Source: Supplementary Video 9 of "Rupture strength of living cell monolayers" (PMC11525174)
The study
The authors grow sheets of MDCK II (dog kidney epithelial) cells between two test rods, digest away the collagen underneath so that the sheet hangs free, and pull one rod at a constant rate while recording force. They test how the cytoskeleton and cell-cell junctions affect the response to large stretch.

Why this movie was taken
It belongs to a set of drug treatments that perturb actomyosin. A wild-type monolayer is treated with 1 µM latrunculin B, which blocks actin polymerization, for 20 min, then stretched. The caption gives a rate of 1% of the initial length per second; a related figure legend gives 0.3% per second for the drug series, so the rate is slightly unsure. Single panel, low-magnification (2x) bright-field view, greyscale, no fluorescent marker. The monolayer spans the gap between the rods. The printed clock is in seconds, from -1224 to 381; stretch starts at 0, and negative times cover the drug incubation. There are 1606 frames. Scale bar 500 µm.

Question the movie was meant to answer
How does a monolayer treated with latrunculin B respond to steadily increasing stretch?

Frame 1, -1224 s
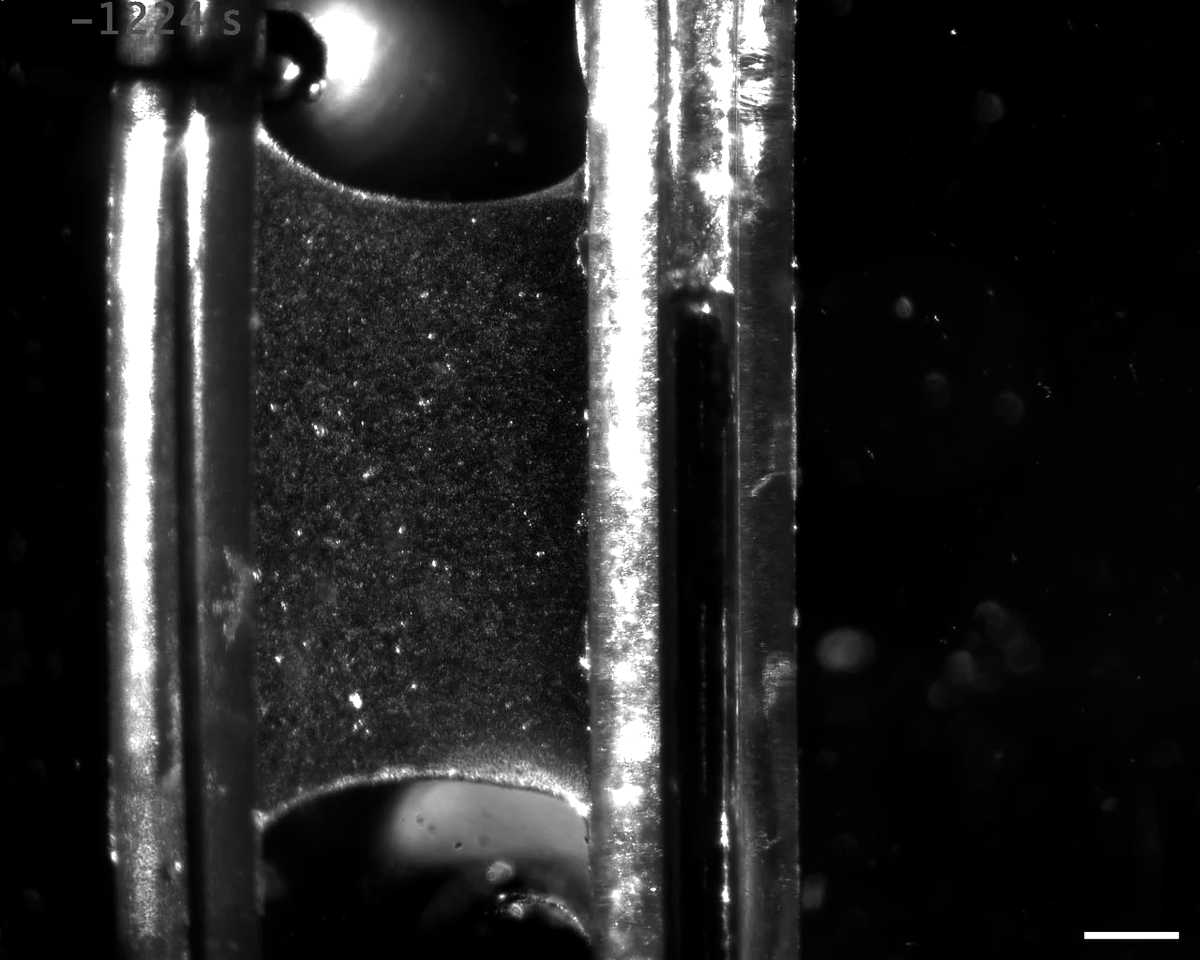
An epithelial sheet of MDCK II cells hangs between two rods with no substrate beneath it, so any load must pass from cell to cell. In such monolayers, cortical actin and myosin II generate tension within each cell, cadherin junctions couple the actin cortices of neighbours, and keratin filaments linked through desmosomes form a second network that, in other work, takes load mainly at large strain. Latrunculin B sequesters actin monomers, so as filaments turn over the cortex should thin and lose tension. The later stretch therefore asks how much of the sheet's stiffness and strength depends on F-actin, and what the remaining keratin and junctions can bear.

At this point the monolayer is intact and unstretched, at or near the start of incubation. It spans about 1.7 mm as a continuous, finely grained layer without visible holes, attached along both rods; individual cells and junctions are not resolved. Its two free edges bow inward between their anchor points, as expected of a sheet under contractile pre-tension, although the shape in which it was cast could contribute. Scattered bright specks are probably rounded or extruded cells, or debris. If actomyosin sets the edge curvature, the edges may relax as the drug acts.

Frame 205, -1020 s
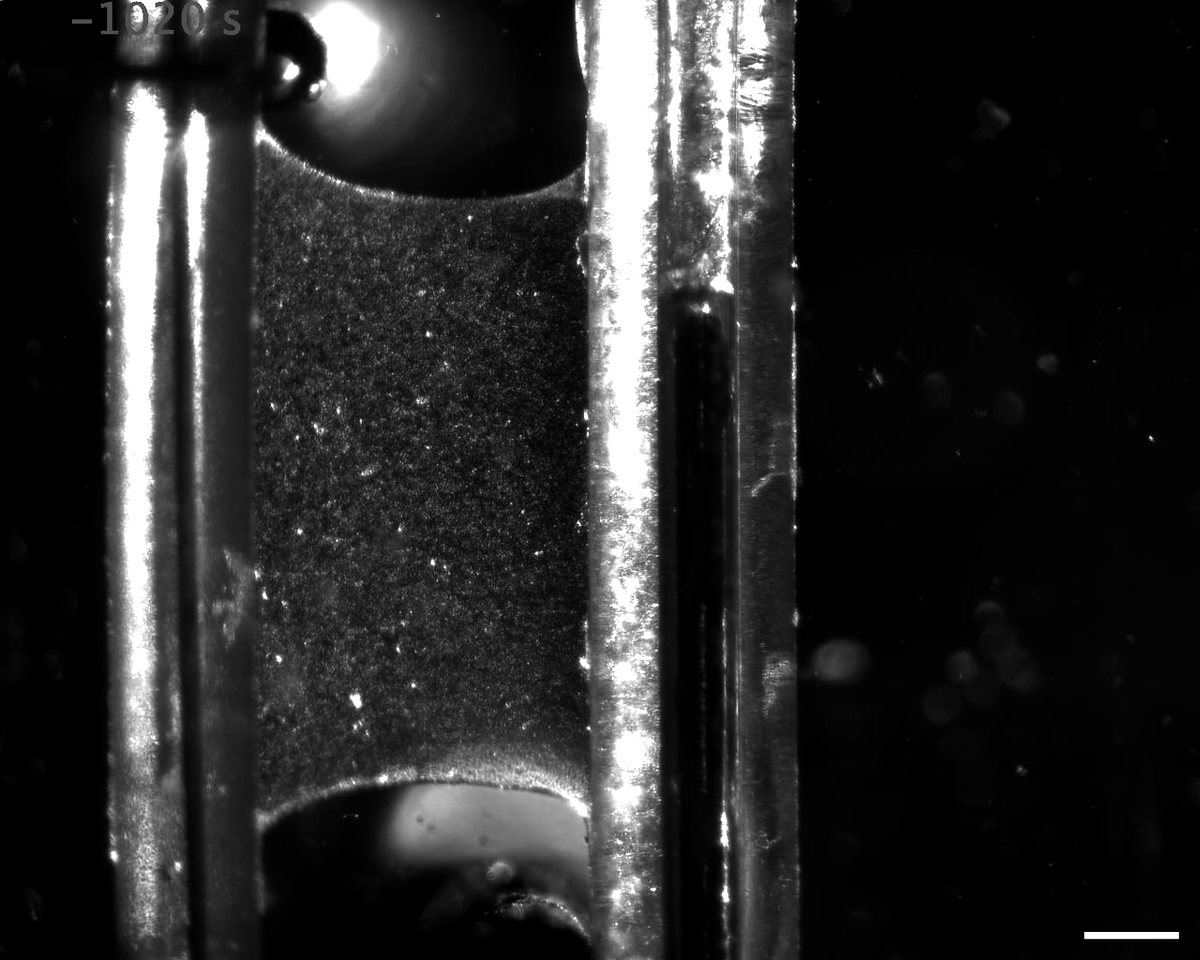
The monolayer is probably losing contractile tension as latrunculin B depletes its actin cortex. Over about 200 s without applied stretch, both free edges creep outward by roughly 15–25 µm, making their inward bows slightly shallower, and the sheet widens by about 0.5% along the rods while the rods stay fixed. The movement is gradual, with no abrupt recoil, as expected if filaments turn over and are not replaced, leaving myosin less network to pull on. In the paper's DMSO-treated sheet the tissue narrows over the same interval, so plain creep or settling is a weaker explanation, although one control sheet cannot exclude it and force is not shown here.

Tension does not fall evenly. For the first 160 s or so the embedded specks also draw together by nearly 1% along the line between the rods, much as in the DMSO sheet, so some contraction probably persists until the drug takes full effect. In other work, latrunculin sharply lowers the stiffness of mature MDCK monolayers yet removes junctional F-actin only partly (PMC4043320).

The sheet remains continuous, and specks keep their neighbours, so cells neither separate nor exchange places on a visible scale.

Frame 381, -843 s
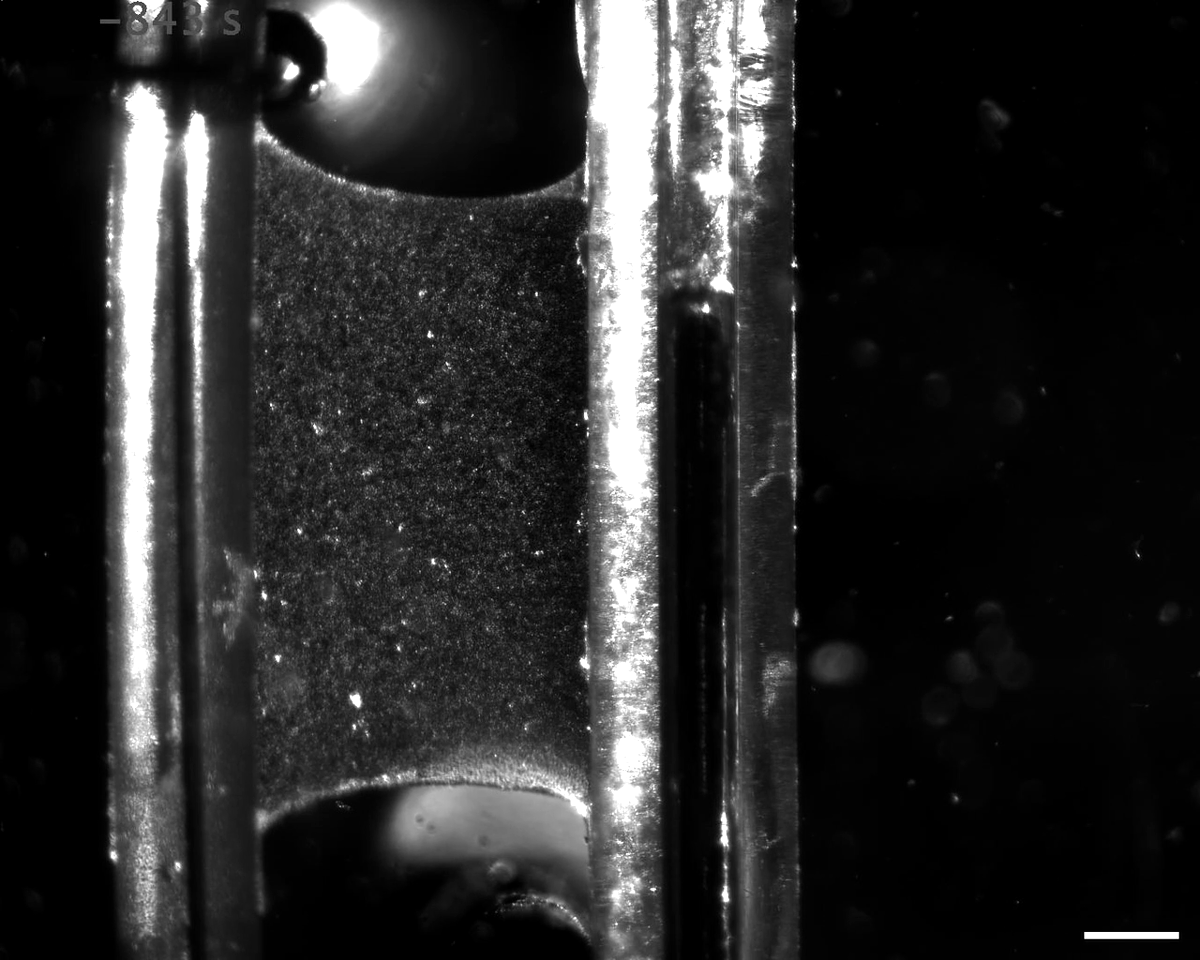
The monolayer stops contracting between the rods and begins to spread. The outward creep of the free edges dies away, adding only some 5–15 µm over almost 180 s, but the specks inside the sheet reverse: those that had drawn together now drift apart toward the two rods by up to about 13 µm. The tissue lengthens by about 1% along that axis, roughly undoing its early shortening, while its width holds. In the paper's DMSO-treated sheet, specks keep converging over the same interval; in its blebbistatin-treated sheet, they also turn from slight shortening to slow spreading. Loss of actomyosin pull is therefore the likely cause, with tissue near the rods perhaps yielding to the rest.

The sheet also scatters slightly more light than at the start, though rods and background do not. Cells may be becoming rounder or more domed, which bright-field at this scale cannot confirm.

The inward bow that remains suggests that contractility is not the only thing setting the edge shape; cast geometry, residual actomyosin or the keratin-junction network could hold it. Both rod attachments stay intact.

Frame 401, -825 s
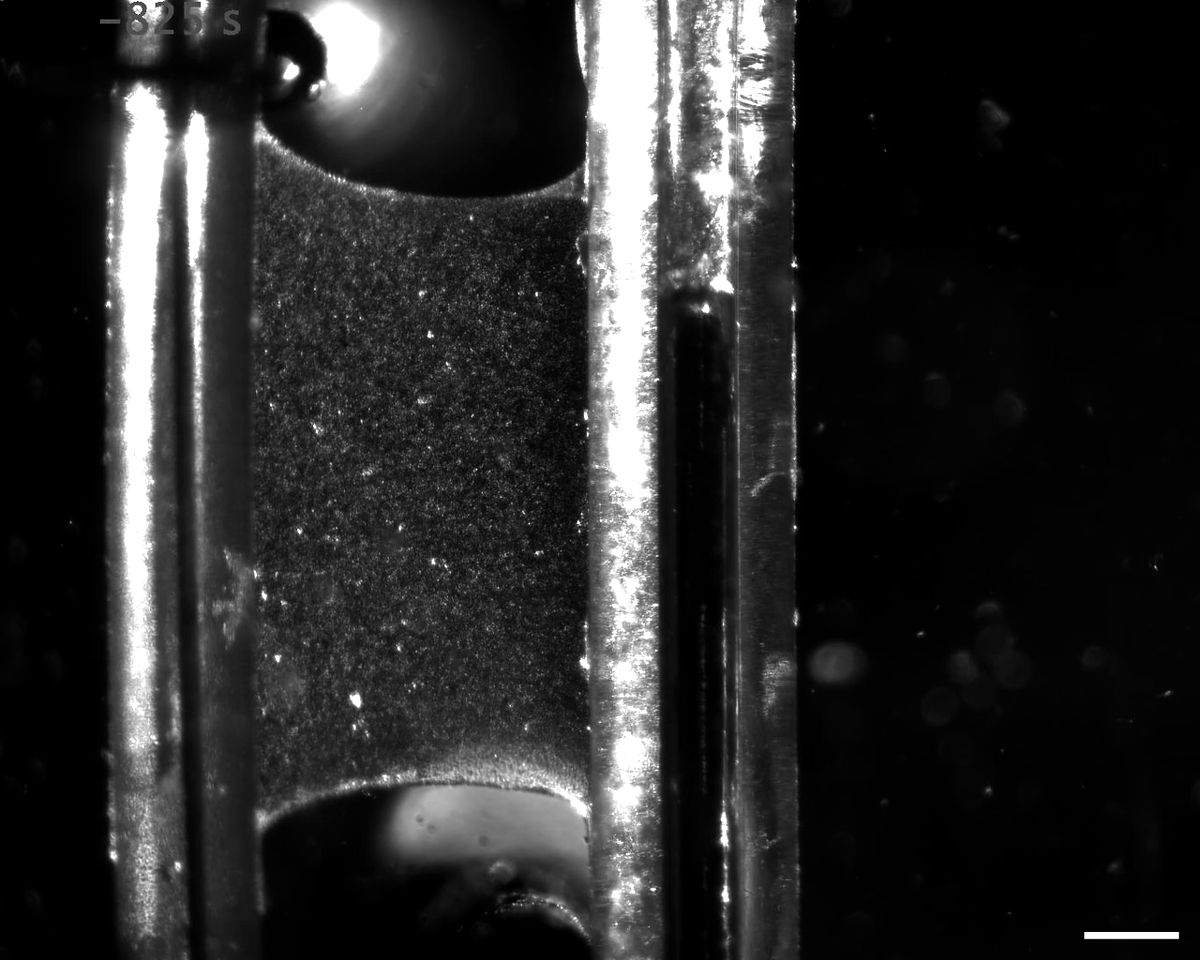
The monolayer does not visibly change over these 18 s: both free edges, the rod attachments and the specks embedded in the sheet stay where they were, with no hole or crack opening. This extends the plateau, although so short an interval could not reveal creep as slow as that of the first minutes.

About 400 s into the recorded incubation, the cells still hold together as one sheet under whatever tension remains. Latrunculin B has probably already thinned their cortical actin, but bright-field contrast at this magnification cannot show the cortex, so the extent of depolymerization remains unknown. The stillness fits a sheet whose residual tension is balanced by its fixed ends and cell-cell junctions, and it says little about strength, because no stretch has yet been applied.

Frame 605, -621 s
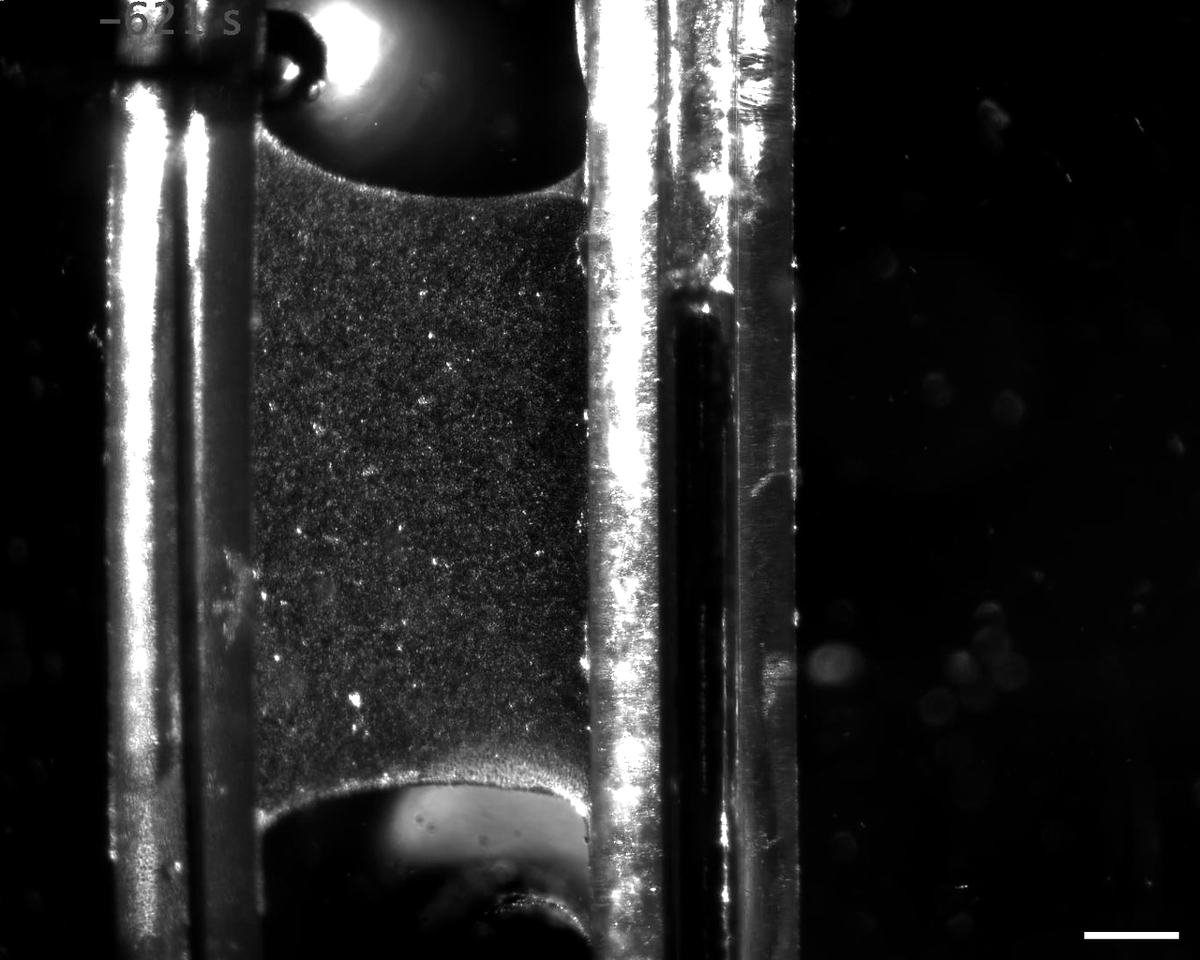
The cells keep relaxing inside a stable outline. Through another 200 s of latrunculin B, about halfway through the recorded incubation, both free edges hold their position within a few micrometres, yet specks still drift apart toward the rods by up to about 8 µm, less than a cell diameter. The sheet lengthens by roughly another 0.6% along that axis, more slowly than before. Edge relaxation was thus largely complete within minutes, while a slower, decelerating creep continues in the interior. Because the rods fix the total length, tissue beside them must be shortening or piling up slightly to make room.

No gap opens at the junctions or rods, and neighbours keep their order, so remaining actin, keratin and junctions hold the sheet together at rest.

The whole sheet, including the already bright margin, continues to scatter slightly more light. This fits a gradual change in cell shape or texture across the tissue better than a local sag. In other work, latrunculin B makes keratinocytes retract and grow taller (PMC7924876), but whether these cells do so cannot be seen.

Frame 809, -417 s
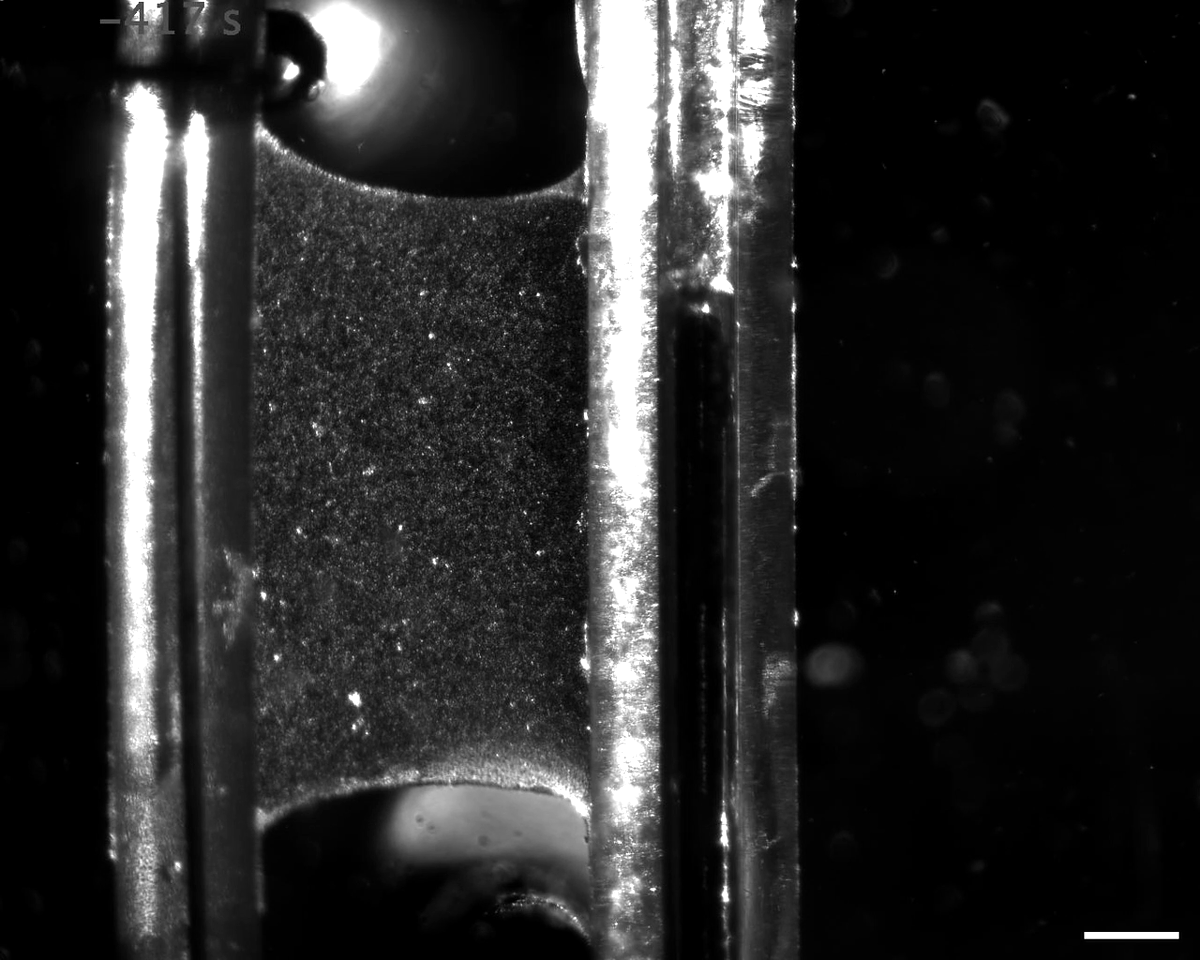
The monolayer's outline stays steady over about 200 s, now some 800 s into the recorded incubation, while its interior creep fades. Both free edges keep their inward bow, specks drift apart toward the rods by at most about 4 µm, and the sheet lengthens by only 0.3–0.4% along that axis. No hole or detachment appears. The cells are therefore still approaching a new mechanical balance with whatever actin, keratin and junctions remain.

The sheet's fine grain persists, with no clusters of bright specks that would suggest widespread extrusion, but scattering from the tissue keeps rising slowly, by about 3% here, while the rods stay constant. In other work, losing F-actin can make cells retract and round up; here neighbours and rods hold each cell in place, so any rounding is probably limited to the cell surfaces. The bright margin gains light in step with the rest, which argues against a progressive local sag. How weak the cortex has become will only show under stretch.

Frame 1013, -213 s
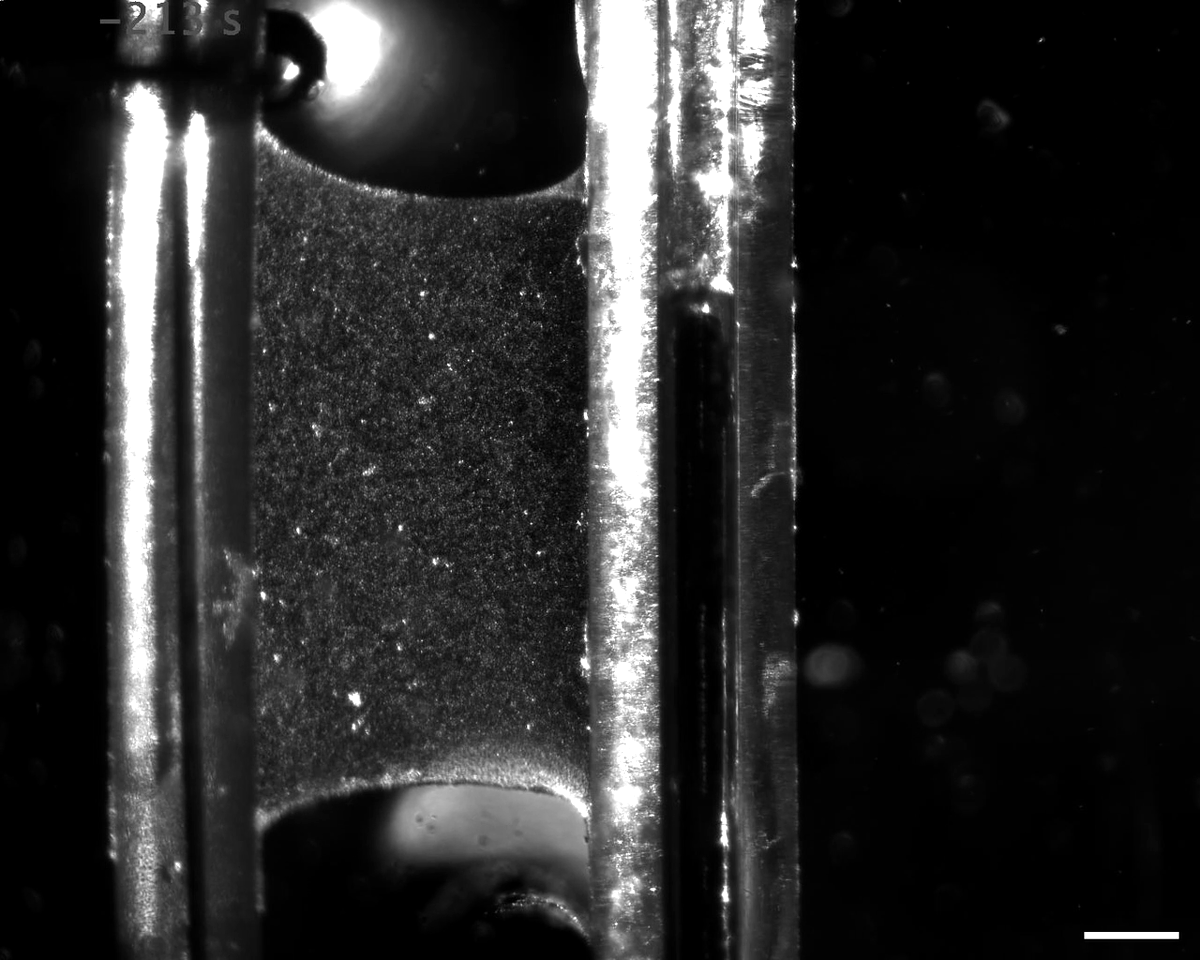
The monolayer is close to mechanical balance, about 1,000 s into the recorded latrunculin B incubation. Over these 200 s its free edges keep their inward bow and both rod attachments hold. Specks still separate toward the rods, but by no more than about 3 µm, or roughly 0.3% along that axis, so the tissue flows very slowly and without tearing. The band of strong scatter along one free edge brightens only in proportion to the rest of the sheet, so it is more likely a stable tilt or curl of the margin than a progressive sag.

Prolonged drug exposure alone is therefore not pulling the cells apart at rest. Their junctions need to bear only the residual tension, which is probably low if the actin cortex is depleted. Cadherin adhesion and the desmosome-keratin network are likely helping to keep neighbours coupled, but neither can be distinguished here. With stretch due in about 210 s, this nearly stable shape gives a clean starting point: later deformation can be attributed mainly to the applied load.

